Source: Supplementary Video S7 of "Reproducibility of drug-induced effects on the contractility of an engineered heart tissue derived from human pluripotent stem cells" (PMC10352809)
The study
The authors measure contraction of cardiomyocytes derived from human pluripotent stem cells, grown either as three-dimensional engineered heart tissues or as flat two-dimensional monolayers, and compare how the two formats respond to compounds with known cardiac actions.

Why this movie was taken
It belongs to the comparison of monolayers with engineered tissues. A monolayer of iCell Cardiomyocytes2 in a 24-well plate, in Tyrode's solution with 0.6 mM calcium, is dosed with 100 nM verapamil, a calcium-channel blocker, under electrical pacing at 1.25 Hz. A companion movie shows an undosed control well. The image is a single greyscale panel from the SI8000 Cell Motion Imaging System, which measures contraction from movement in the video; no fluorescent marker is mentioned. The file has 800 frames of 512 by 512 pixels, many of them repeats; frame interval and scale are not given. The movie was identified by its file number and the monolayer appearance.

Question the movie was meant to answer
What contractile motion, if any, does the paced monolayer show at this verapamil dose, and how is it distributed in space and time?

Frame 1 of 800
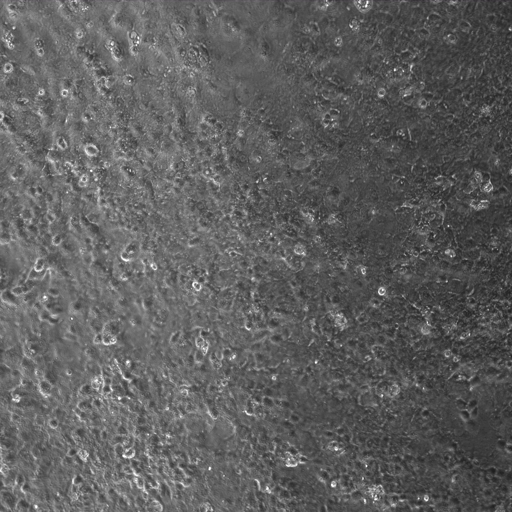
The cells form a confluent sheet of human stem-cell-derived cardiomyocytes that should work as one electrically coupled muscle. In such sheets, each pacing pulse depolarizes the membrane and current spreads through gap junctions. L-type calcium channels then open, and the entering calcium triggers further release from the sarcoplasmic reticulum. Calcium binding to troponin lets myosin pull on actin, and relaxation follows as pumps and exchangers clear the calcium. These immature myocytes generally have few T-tubules and lean heavily on calcium entering from outside. Verapamil at 100 nM, near the range where it blocks L-type channels, should therefore weaken the beat, and 0.6 mM external calcium already limits influx. The test is whether excitation at 1.25 Hz, one stimulus every 0.8 s, still produces shortening, and where.

Here the myocytes are packed into a continuous layer with granular texture and indistinct borders, the close contact that coupling needs. Scattered rounded, refractile bodies are probably loosely attached or dying cells lying on the sheet; they and the granules can serve as passive markers of its motion. Anchored to a stiff well bottom, the cells probably shorten only slightly. One unlabelled frame cannot show whether they are contracted or relaxed, or how strongly verapamil is acting.

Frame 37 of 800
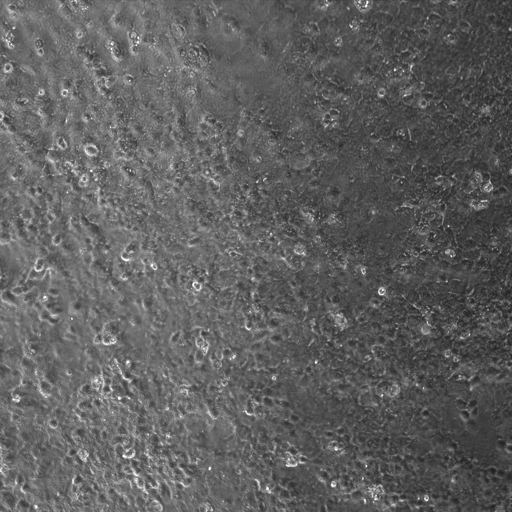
The monolayer contracts: it finishes relaxing from an earlier beat in the first few frames, rests for about 25 frames, then shortens sharply from about frame 34 and reaches its peak near frame 37. Granules and cell borders move by far less than a granule's width, too little to notice by eye, but both halves of the sheet move together. Verapamil at 100 nM has therefore not abolished excitation-contraction coupling here. Enough calcium still reaches troponin to recruit cross-bridges.

The untreated companion well beats regularly every 60 frames. If each of those beats follows a 0.8 s stimulus, 75 frames make one second, so this upstroke takes roughly 50 ms. The peak movement is only about half that of the untreated well, as expected if L-type entry and the release it triggers are reduced. The wells hold different cells, however, so the difference cannot be put down to the drug alone. The stiff well bottom keeps visible shortening small in both.

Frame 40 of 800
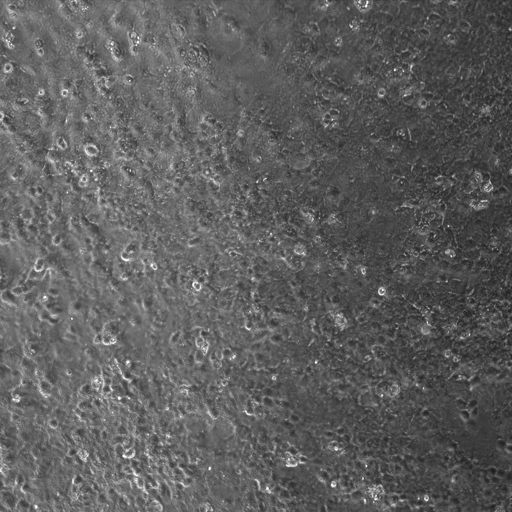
The myocytes pass peak shortening and begin to relax over these three frames, about 40 ms. The small displacement of granules and borders has started to shrink but most of it remains, as cross-bridges are still attached while cytosolic calcium is probably already falling.

The peak is brief. In the untreated companion well the sheet stays substantially shortened for much longer after its peak. A short plateau of force fits a smaller, shorter calcium transient, which L-type block would produce by cutting calcium entry and by shortening the action potential. In other stem-cell-derived cardiomyocytes, the L-type blocker nifedipine shortened the action potential (PMC5215924). Neither voltage nor calcium is recorded here, so that mechanism is an inference.

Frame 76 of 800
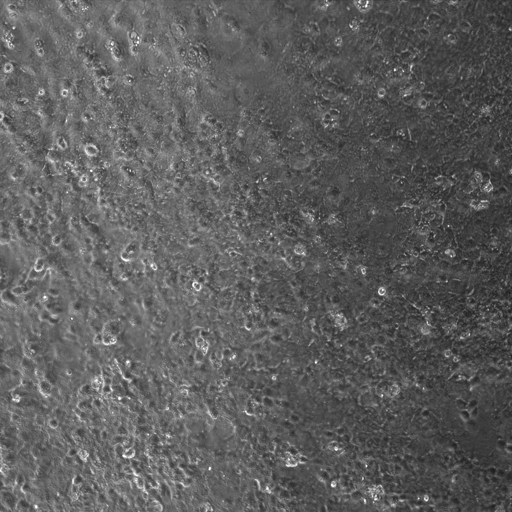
The myocytes complete their relaxation and then rest. Displacement falls away until about frame 51, some 0.2 s after the peak, and the granules and borders then hold their positions through frame 76. Calcium is presumably being cleared by SERCA and the sodium-calcium exchanger, so that troponin releases it and cross-bridges detach.

The whole twitch lasts about 0.16 s at half its height, against about 0.34 s in the untreated companion well. A shorter, weaker twitch fits less calcium entering per beat, which leaves less to remove. The sheet returns to nearly the same length it held before the beat, with no sign of residual tension building up, so the cells are not calcium-overloaded in a way that shows as contracture.

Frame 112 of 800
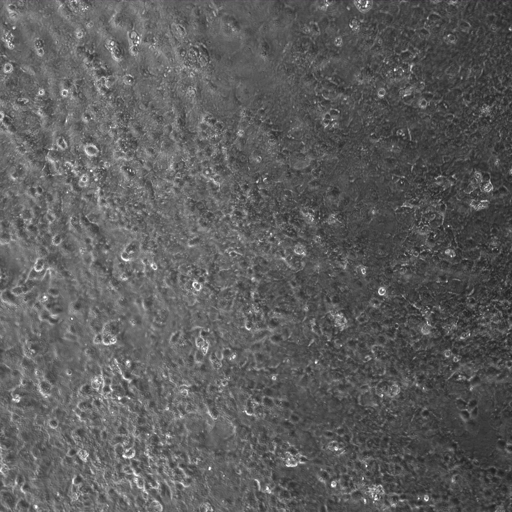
The monolayer beats twice in this interval. A full-sized twitch rises near frame 81, peaks around frame 84 and has relaxed by about frame 98. A second rises near frame 109 and is at its peak now. The first comes 45 frames, about 0.6 s, after the beat before it, and the second only 28 frames, about 0.38 s, later. Neither gap is the 0.8 s of the pacing, so the sheet is generating beats beyond those the stimulator asks for.

The early beat reaches only about three quarters of the height of the one before it, although the sheet had relaxed first. The likely reason is incomplete recovery: after a short pause, L-type channels and release channels are still partly inactivated and the stores partly refilled, so the calcium transient is smaller. Verapamil may add to this because it leaves blocked channels slowly.

Both beats move the same places in the same directions, so the early one is a beat of the whole sheet and not of a local focus alone.

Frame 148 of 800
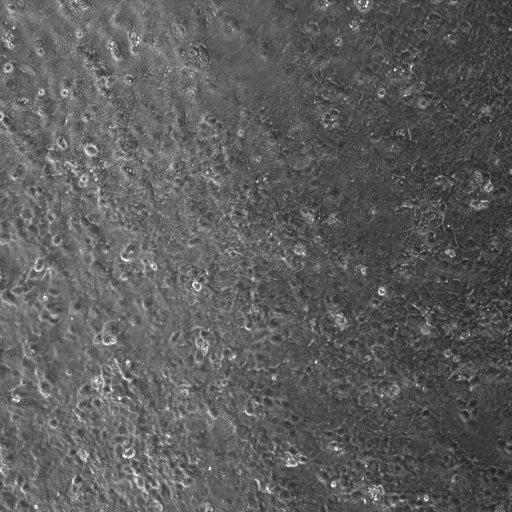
The myocytes relax from the early beat by about frame 125 and then stay at resting length through frame 148. The smaller twitch decays over much the same time as the full-sized ones, so relaxation appears little changed even though the beat was weaker.

The quiet stretch gives channels and stores time to recover. L-type channels lose inactivation, ryanodine receptors become releasable again, and SERCA refills the sarcoplasmic reticulum. A membrane with automaticity would also be drifting toward threshold during this pause, which could start the next beat without a stimulus. That is a guess from the irregular spacing of the beats, as the stimulus times are not marked. The sheet stays intact and shows no local patch twitching on its own between beats.

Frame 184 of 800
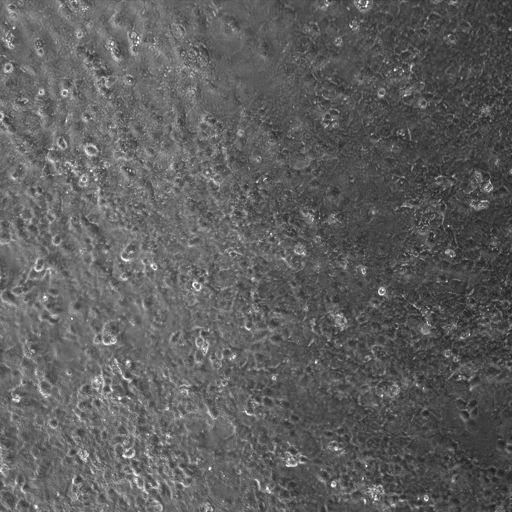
The monolayer beats once more, at full size. Shortening rises near frame 155, peaks around frame 159 and has gone by about frame 173. This beat follows the early, weaker one by about 46 frames, or 0.62 s, and the longer pause has restored the twitch, as expected if channels and calcium stores need that time to recover.

It also arrives 120 frames after the first beat seen, which equals two 0.8 s pacing cycles on the companion well's timing. The sheet has made three beats in that time, spaced about 0.60, 0.38 and 0.62 s. If this repeats, the stimulator is probably still influencing the rhythm without commanding every beat. In other work, periodic stimulation of spontaneously beating human stem-cell-derived cardiomyocytes resets their clock and produces fixed ratios of beats to stimuli (PMC12900431).

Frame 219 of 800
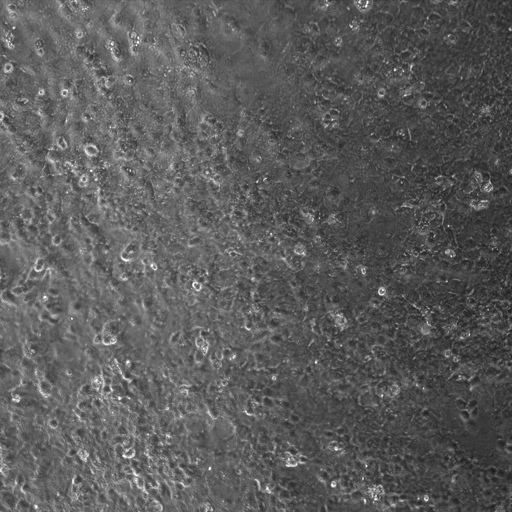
The monolayer makes another full-sized beat, rising near frame 200, peaking around frame 203 and fully relaxed only at the end of this interval. It follows the last beat by 45 frames, about 0.6 s, and falls 120 frames after the earlier beat at frame 81, so the grouping of beats is repeating every two pacing cycles.

The likeliest reading is that the sheet has its own rhythm of about 0.6 s, faster than the 0.8 s pacing, and that it fires before many stimuli arrive. L-type block can favour this: nifedipine, another blocker, raised the beating rate and shortened the action potential in stem-cell-derived cardiomyocytes (PMC5215924), and a shorter action potential frees the membrane sooner for the next one. Whether verapamil does so here cannot be told from motion alone.

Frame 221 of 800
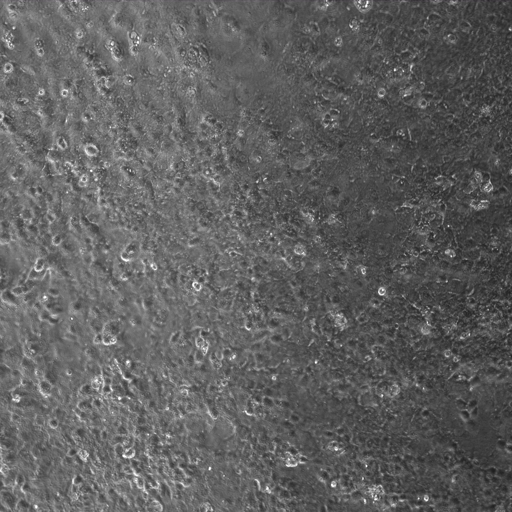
The myocytes have just finished relaxing and stay at resting length over these two frames, about 27 ms. Granules and cell borders hold their spacing, and the change in image brightness has no matching movement, so it does not come from cells pulling on one another.

This is diastole between beats, with calcium presumably low and cross-bridges mostly detached. It says nothing against contraction at this dose, because the last twitch ended only a few frames earlier.

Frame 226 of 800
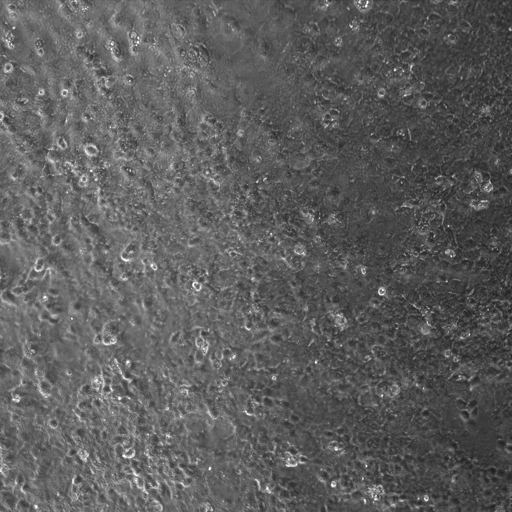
The myocytes remain relaxed over these five frames, about 65 ms, and no part of the sheet has begun to shorten. Granules and cell borders keep the positions they had at the end of the last twitch.

The last beat began about 25 frames ago, near 0.34 s. At the same point after the beat at frame 81 the sheet was about to make its early, weaker beat, so if the rhythm repeats, excitation may already be near or under way here. Calcium has to rise and bind troponin before the cells move, so the sheet can look still while that happens. Voltage and calcium are not recorded, so this is only a possibility.

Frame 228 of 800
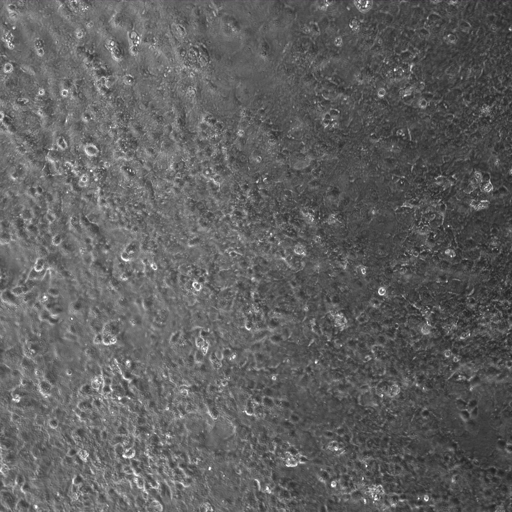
The monolayer starts to shorten at about frame 228. Granules and cell borders that were still two frames ago begin moving along the same paths as in earlier beats, so enough calcium has reached troponin for cross-bridges to pull against the well bottom.

This beat comes only 28 frames, about 0.37 s, after the last, and 120 frames after the earlier short-coupled beat. It is the early beat of the group returning on schedule. A stimulus that arrives once the sheet has recovered, but before its own next beat is due, would produce exactly such an early beat, so this is probably the one the pacing captures. The stimulus times are not shown, so that remains a guess.

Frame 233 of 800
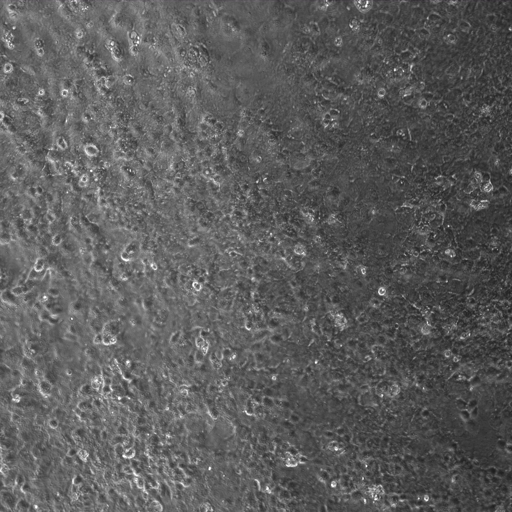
The early beat reaches its peak around frame 231 and holds near it at frame 233. The sheet as a whole is shortened, with no group of cells left behind. Some patches draw together while their neighbours are stretched, as must happen in a sheet whose outline is fixed to the well.

Peak movement is again about three quarters to four fifths of a full-sized beat. The repeat of the same reduction after the same short pause supports incomplete recovery of calcium entry and release as the cause, and argues against a chance dip. From first movement to peak takes only a few frames, about 40 to 60 ms, so the early beat rises about as fast as the others even though it ends lower.

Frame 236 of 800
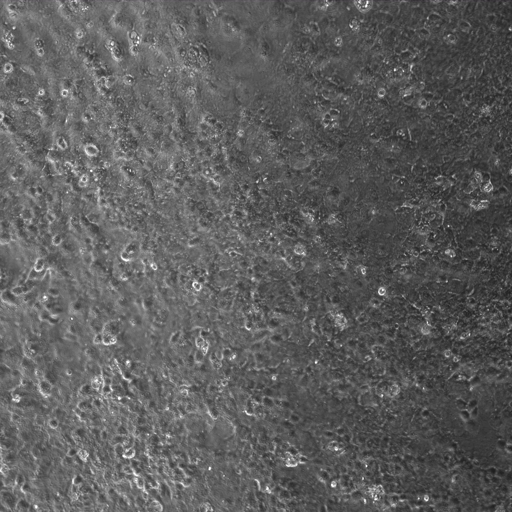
The sheet leaves the peak of its early beat and starts to relax during these three frames, about 40 ms. Most of the shortening is still present, as calcium removal has only begun to lower the number of attached cross-bridges.

The short plateau resembles the full-sized beats of this well and differs from the prolonged shortening of the untreated companion well. The brevity therefore belongs to every beat here, early or not, and is more likely to reflect the drug or this well's faster rhythm than the prematurity of one beat.

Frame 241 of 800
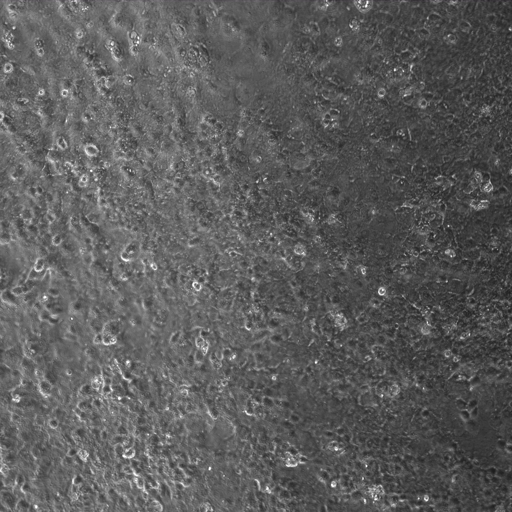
The myocytes relax quickly over these five frames, about 65 ms, and lose most of the remaining shortening. Granules and cell borders travel back along the paths they took during the upstroke. The stretched neighbours and the compressed attachments to the well probably help to return the cells to length as cross-bridges detach.

The whole sheet lets go together, with no patch that stays contracted. That fits calcium falling in all coupled cells at about the same time, as pumps and the sodium-calcium exchanger clear it.

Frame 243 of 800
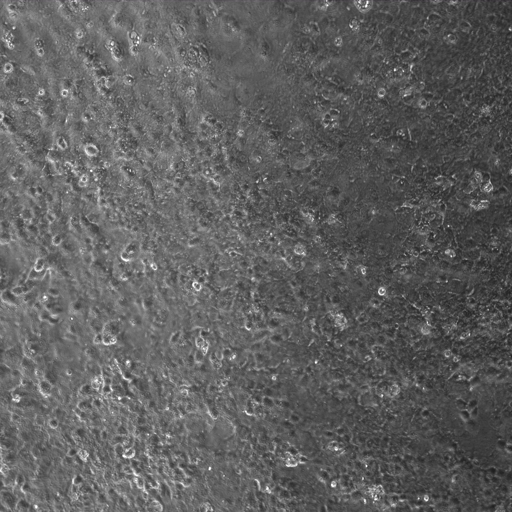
The myocytes are in the last part of relaxation over these two frames, about 27 ms, with only a small remainder of the early beat's shortening left and little further change. The slowing return is typical of late relaxation, when calcium is already low and the last cross-bridges detach.

No new beat begins. The early twitch has thus run its course within about 16 to 18 frames, near 0.2 s, and the sheet is close to the length from which the next beat will start.

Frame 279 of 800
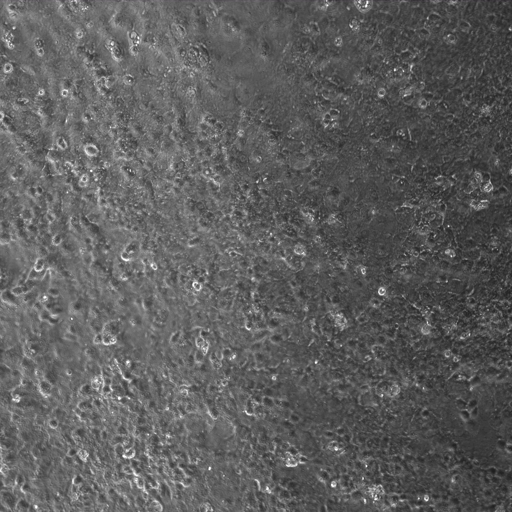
The monolayer rests from about frame 246 to 273 and then makes another full-sized beat, which rises near frame 275 and is at its peak now. The pause since the early beat began is about 47 frames, or 0.63 s, long enough to restore the twitch to full height.

Beats near frames 35, 155 and 275 now mark two complete repeats of 120 frames. Each holds three beats spaced about 0.60, 0.38 and 0.62 s while the stimulator should deliver two pulses. So exact a repeat suggests that the pacing is resetting the sheet's faster rhythm. One consistent reading is that every second pulse captures and gives the early beat, the next falls soon after a spontaneous beat while the cells are refractory, and spontaneous beats fill the gaps. Failed capture at every pulse would leave no reason for the rhythm to match two pacing cycles.

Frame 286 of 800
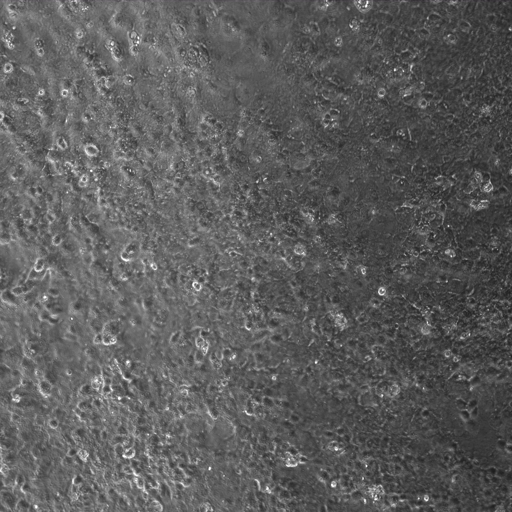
The myocytes relax from this beat, and by frame 286 roughly half of the shortening has gone. Seven frames, about 90 ms, are enough for that, the same pace as in the earlier full-sized beats.

The fast return again fits a short calcium transient and quick cross-bridge detachment. The shape of the twitch has not changed since the first beat, so within this time there is no sign of block deepening from beat to beat, of stores running down, or of the sheet tiring. Verapamil's effect, if it explains the small short beats, had already reached a steady level when the recording began.

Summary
The cardiomyocytes form a confluent sheet that still contracts as one muscle at 100 nM verapamil, with movements too small to follow by eye. Normally a pacing pulse depolarizes the cells, current spreads through gap junctions, calcium entering through L-type channels triggers store release, and calcium on troponin permits cross-bridge force. Verapamil and 0.6 mM external calcium both limit the entry step.

From frame 1 to frame 286 the sheet beat near frames 35, 81, 109, 155, 200, 228 and 275, and relaxed fully between beats. The untreated companion well beats every 60 frames; if that is the 0.8 s pacing, 75 frames make one second. Peak movement here was about half that of the untreated well and each twitch lasted about 0.16 s at half height, against 0.34 s. Beats were grouped in threes, spaced about 0.60, 0.38 and 0.62 s, and the beat after the shortest gap reached only about three quarters of full height. The group repeated every 120 frames, two pacing cycles, and went on unchanged to the end of the file. No creep into contracture, blebbing or retraction appeared.

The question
The movie shows weak, brief but regular contraction of the whole sheet. In time, 19 beats occur in 800 frames, about 113 per minute, against 75 stimuli per minute, so the monolayer makes three beats for every two stimuli and does not follow the pacing one to one. In space, all quarters of the field move by similar amounts, with the two halves in step. Within the field, motion is patchy: some groups of cells draw together while their neighbours are stretched, and the best-moving places shift more than twice as far as the median. Activation spreads across the field within about one frame, too fast to show a direction. The same pattern returns in every beat, early or not.

Weakening and shortening fit reduced L-type entry. In a multicentre study, verapamil also reduced or stopped contraction in human stem-cell-derived cardiomyocytes (PMC7357169). This movie cannot prove the cause, because the comparison is with one other well, no predose record exists, and the higher beat rate could itself lower and shorten each twitch. The exact repeat every two pacing cycles argues that stimuli do affect the rhythm, but stimulus times are not marked and the time scale rests on the companion well.

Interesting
1. The three-to-two rhythm is probably an intrinsic beat of about 0.6 s that the slower pacing resets on every second pulse, the other pulse meeting refractory cells. Confidence in the repeat is high, in the mechanism moderate. Phase resetting of this kind is known in such cells (PMC12900431). Record the stimulus marks and voltage, then pace faster than the intrinsic rate: one-to-one capture should return.

2. The extra beats mean contraction measures at this dose may be averages over spontaneous, early and paced beats. Verapamil may have sped the intrinsic rate, as nifedipine did in other stem-cell-derived cardiomyocytes (PMC5215924), or this well may simply beat faster. Confidence is low. Follow the same wells before and after dosing, without pacing, and compare twitch size at matched intervals.

3. Early beats are weaker although the sheet relaxed first, which points to incomplete recovery of calcium entry or release. The reduction is certain, its cause less so. Deliver single test pulses at varied delays with a calcium dye, with and without verapamil: slow unblocking would delay recovery.

